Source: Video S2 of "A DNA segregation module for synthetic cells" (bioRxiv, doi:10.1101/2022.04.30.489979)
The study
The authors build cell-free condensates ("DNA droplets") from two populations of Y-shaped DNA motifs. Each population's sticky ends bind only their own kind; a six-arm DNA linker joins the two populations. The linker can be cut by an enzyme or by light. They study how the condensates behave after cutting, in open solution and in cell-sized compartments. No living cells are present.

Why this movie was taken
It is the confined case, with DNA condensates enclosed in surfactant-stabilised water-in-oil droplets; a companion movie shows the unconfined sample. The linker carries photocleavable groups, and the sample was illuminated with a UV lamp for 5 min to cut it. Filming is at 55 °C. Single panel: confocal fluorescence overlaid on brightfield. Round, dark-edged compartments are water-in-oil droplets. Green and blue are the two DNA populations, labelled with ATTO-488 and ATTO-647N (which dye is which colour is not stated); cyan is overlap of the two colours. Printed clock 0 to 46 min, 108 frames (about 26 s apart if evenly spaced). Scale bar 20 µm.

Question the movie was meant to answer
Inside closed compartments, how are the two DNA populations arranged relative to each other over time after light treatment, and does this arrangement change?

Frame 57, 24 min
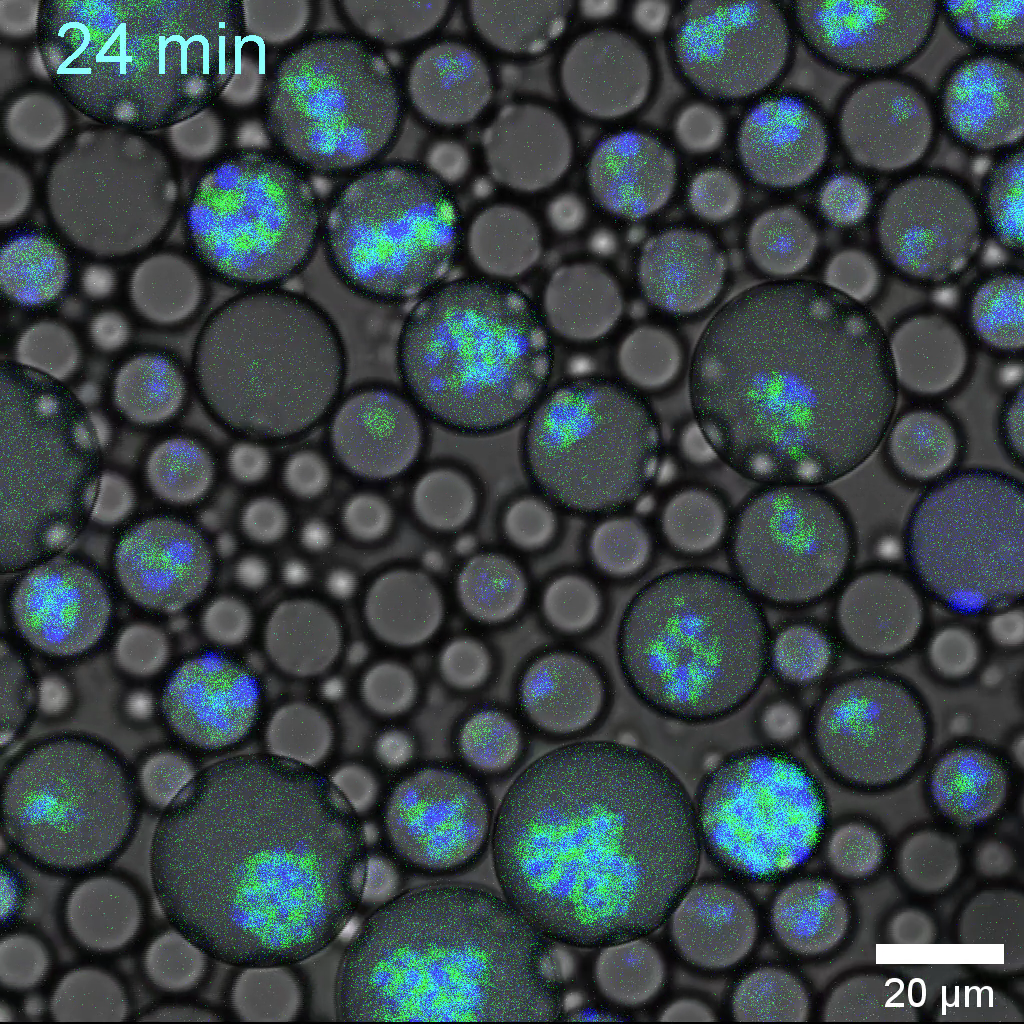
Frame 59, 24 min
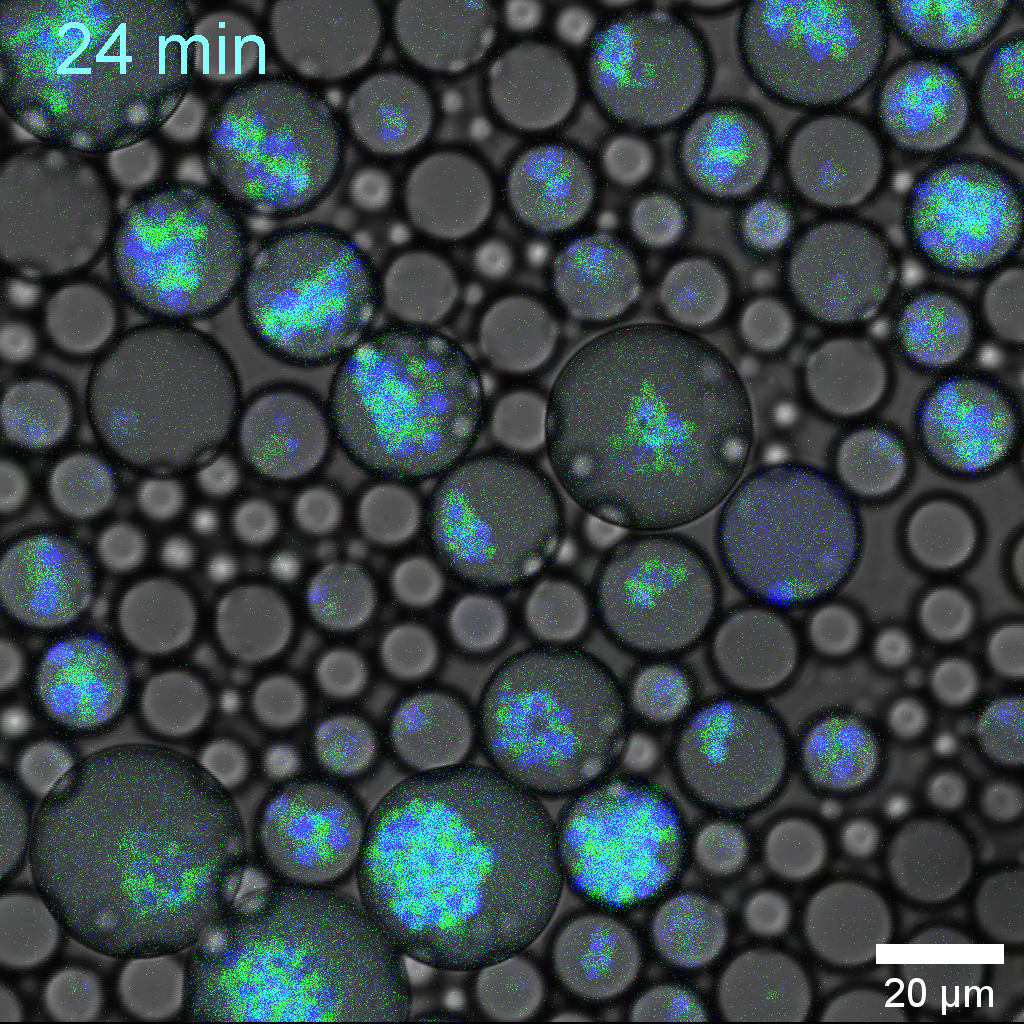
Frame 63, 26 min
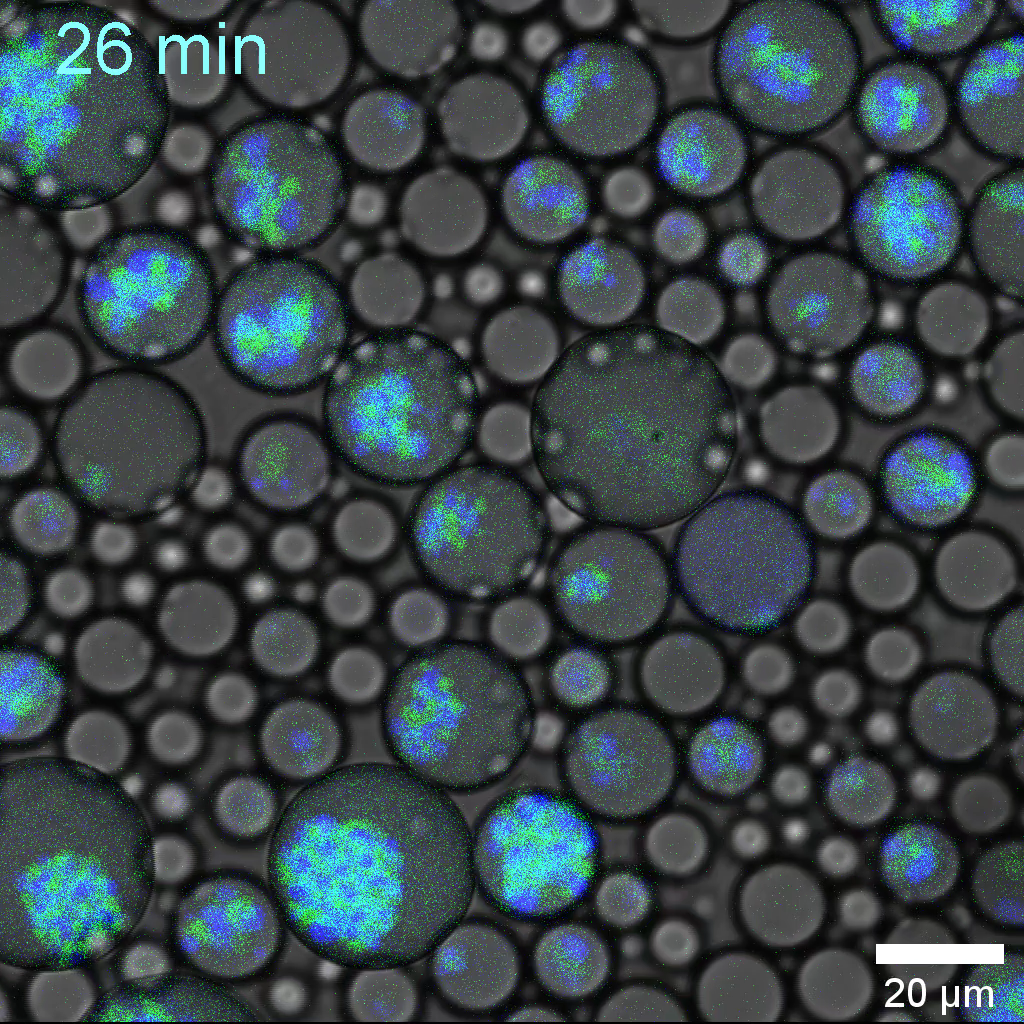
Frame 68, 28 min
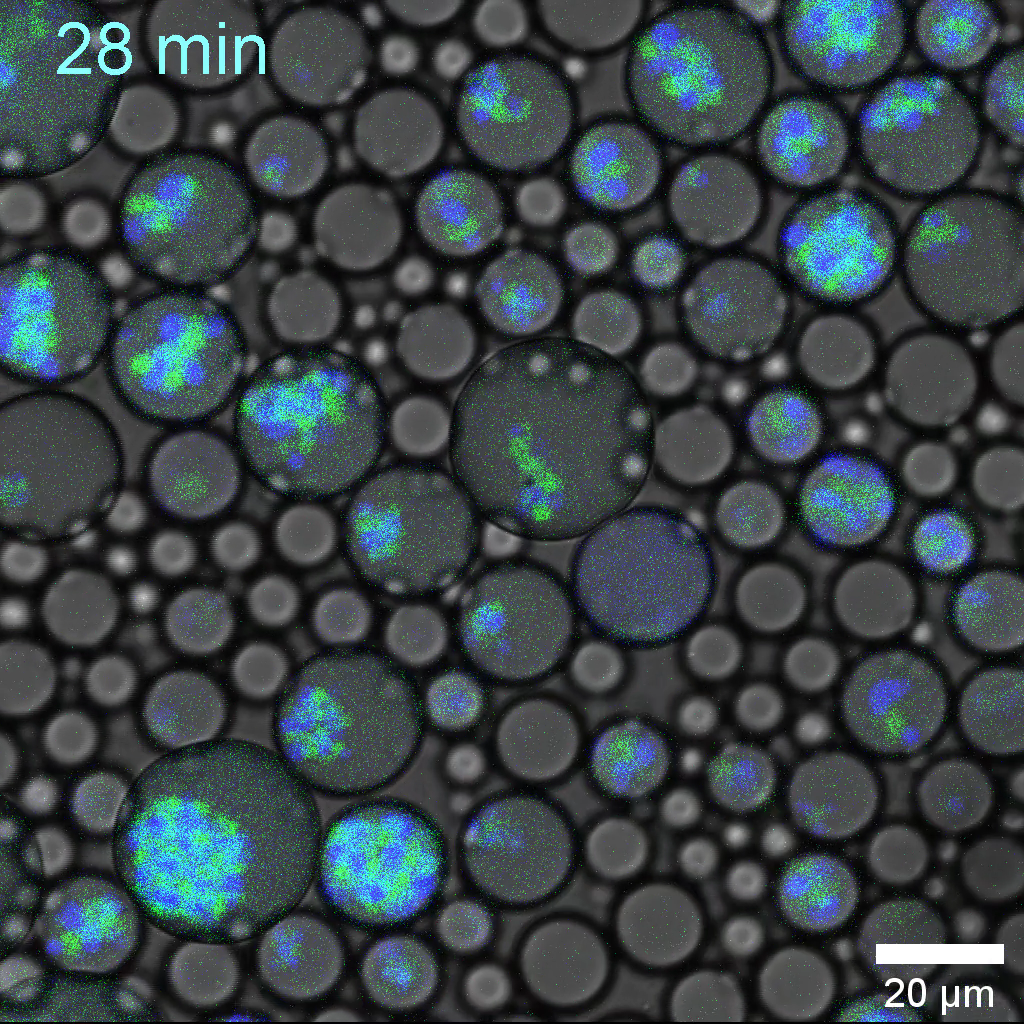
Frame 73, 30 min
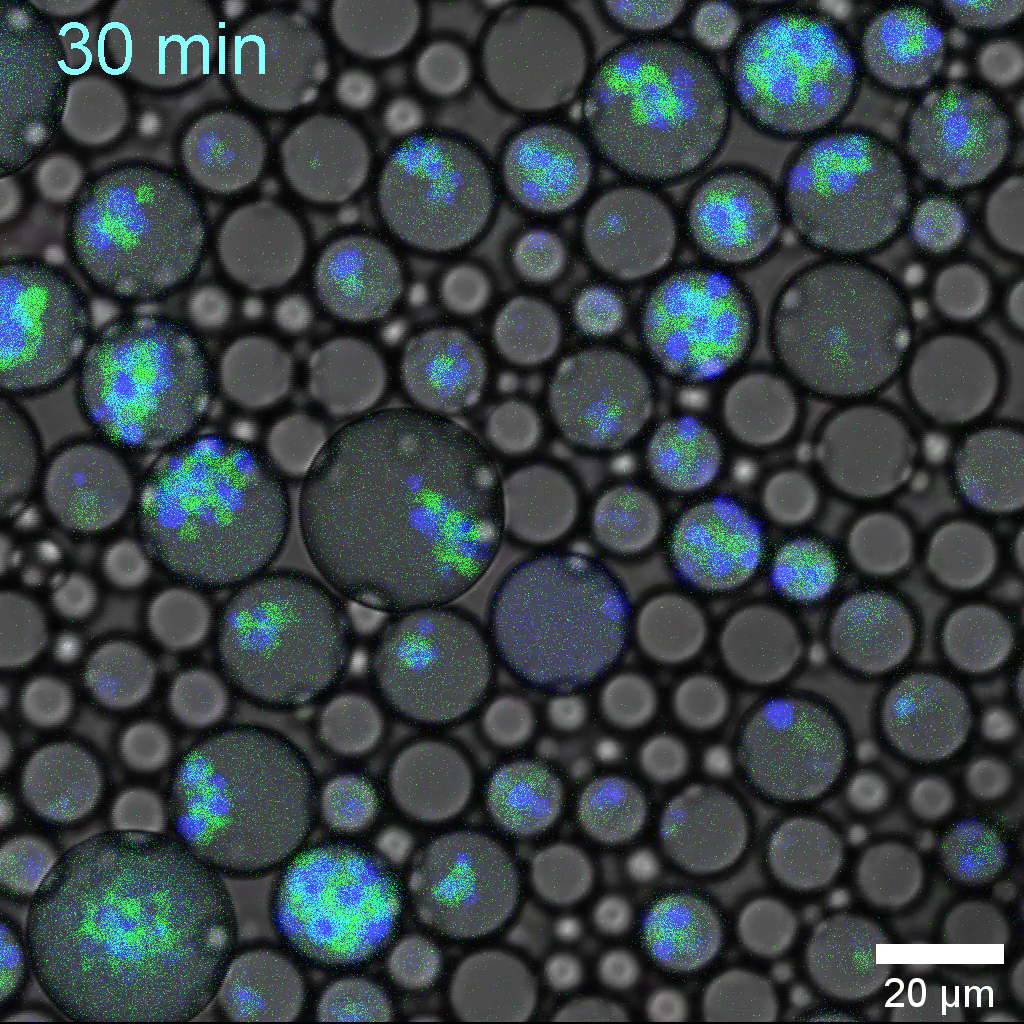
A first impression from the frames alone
One compartment keeps a diffuse pool of one DNA population, with a few small bodies of both populations at its wall. Seen: the whole interior carries even signal from one population for over 20 min, unlike neighbours of similar size. Its condensed DNA appears only as small patches against the wall, at changing positions, of either population alone or the two side by side. Known: free strands or motifs below the network threshold stay dissolved. Inference: this compartment probably enclosed an excess of one motif, mis-assembled Y-motifs or labelled strands that cannot join the network. The wall position could reflect attraction to the surfactant layer or settling along the curved floor. If the pool is competent motif, it would be a natural off-stoichiometry experiment, showing how composition decides between wall-bound bodies and a bulk patchwork. The background does not explain it.

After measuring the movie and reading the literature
One compartment holds mostly dissolved blue-labelled DNA
In a field of oil-enclosed DNA condensates, one compartment stays evenly filled with the blue label, without a matching green haze, for over 20 minutes while small blue and green bodies appear near its wall; the paper's own supplement shows a related dissolved-blue state after longer heating, so this is probably a composition-driven or early case of a known kind, with the cause untested.

The cause is untested: one confocal slice of an overlay movie, no z-stack, bleaching or dye swap for this compartment, and no view of it before about 21 min. What follows rests on 1 compartment.

The observation is real. The compartment enters already filled with blue signal and keeps it to about 44 min. With bodies masked, blue is 26.0 +/- 0.9 and green 7.6 +/- 0.5 over 40 frames, with blue declining about 0.3% per minute. The signal is flat across the interior, ends at the oil wall and has almost no spatial correlation. Its whole-slice blue/green ratio is 3.36; 24 other tracked circles with DNA give 1.08-1.87. It is an outlier in colour ratio, not in absolute blue, since DNA-rich compartments are brighter.

Small blue and green bodies appear near the wall, alone or paired. They are the most peripheral of the tracked set, but one low-DNA compartment with few bodies is close, so attraction to the surfactant is neither shown nor excluded. Colour separation in the bodies is within the neighbours' range.

What is the pool? The listed dye strands are linker strands without their own sticky end, so colour reports labelled linker pieces rather than Y-motifs. Dilute blue is 2 to 10 times that of two similar-size compartments. This implies, by inference, labelled material that binds poorly or different conditions inside. The skewed ratio favours an excess of blue-labelled, non-condensing material.

The main rival is nearly as likely. The paper states that the blue population is less stable whichever dye is used. Fig. S9 shows diffuse blue around compact green after 105 min at 55 C, with a dye-swapped counterpart. In Video S3 blue fills a vesicle and later re-condenses. Early dissolution before 21 min would look similar. The ratio speaks against it, but green outside the slice could restore the balance, and one same-size compartment also has low green (4.7). Fig. 3b at low salt shows no blue pool.

The first reader was right about the pixels and reasonable about excess or non-joining strands; that nothing explains it does not hold against Fig. S9. The source shows the kind of state and, in what I read, does not mention this compartment. Figs S3-S5, S8 and S10 were read by caption only. The papers searched gave nothing closer. What is left as new is one compartment with an odd blue/green composition: a low-interest new case of a known kind.

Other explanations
1. Selective dissolution of normally composed blue condensate, earlier than in neighbours. About 38%. For: Fig. S9a shows diffuse blue around compact green after cleavage and 105 min at 55 C; in S9b with dyes swapped the same population loses its compact form, though it looks more granular. Fig. 4b/Video S3: blue dissolves in a vesicle. Pool times volume would equal a blue condensate of about 6-7 um radius (inference). Against: green should then be condensed in proportion, but blue/green stays 3.36. This is weakened because green could lie outside the slice: one similar-size compartment averages green 25, the other only 4.7, so low green alone is not abnormal. The pool did not grow in view, but dissolution before 21 min cannot be excluded. As a low-salt cause: Fig. 3b at 0.15 M NaCl shows no blue pool, and separation in the bodies is within the neighbours' range.
2. Carry-over from another preparation, or coalescence before filming. About 12%; no direct evidence, not testable here.
3. Optical artefact, focus or crosstalk. About 3%. Against: bounded by the wall, moves with the compartment, stable over 40 frames.
4. Dye-specific contaminant or free ATTO-647N. About 2%; not separable from labelled strand here. S9b argues that in general the effect follows the population.
Wall location: cause undecided. Bodies here are the most peripheral of the tracked set; only one low-DNA compartment, with few bodies, is similar. Body size, settling and surfactant attraction are not separated. The paper reports blue wetting at 65 C and at 2-4 M NaCl; here green is also at the wall.

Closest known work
Nearest, opened: the source preprint 10.1101/2022.04.30.489979, Fig. S9 and Fig. 4b/Video S3. Same: blue population diffuse, other compact. Differs: 105 min or a GUV rather than by 21 min in a water-in-oil droplet; a large green body there, only small bodies of both populations here. Left as new: one compartment differing in blue/green composition from 24 others in the same field.
PMC11350047 (opened, keyword passages): DNA droplet division by linker cleavage; notes 'slight dissolution of droplets' making background late in the run; no per-compartment outlier in those passages.
PMC10044877 (opened, keyword passages): Y-motif droplets have a dispersed state above a sticky-end-dependent temperature; no compartment outlier in those passages.
PMC10367961 and PMC10907372: not opened, search openings only; fluorosurfactant-DNA particle interaction, and controlled DNA condensation.

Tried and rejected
Optical bleed or focus artefact: unlikely from flat profile, sharp boundary and stability. Unresolved specks: rejected by autocorrelation. Growth of the pool during filming: rejected, it falls slightly. Second blue-only compartment: not found; the one remaining hit is a small circle of radius 38 px, dilute 15.2/6.2, with ordinary totals 26.8/20.5. Faster separation as a sign of low salt: not supported.
Corrected on checking: two circles in a check (at y,x 416,640 and 474,682) fall inside the large touching compartment and are false, so they are no longer used as neighbours. This leaves one comparator for wall position instead of two, and a ratio range of 1.08-1.87.
Limits: one compartment, one slice, overlay display scaling, circle detection with false and partial fits, others tracked 7-31 frames each.

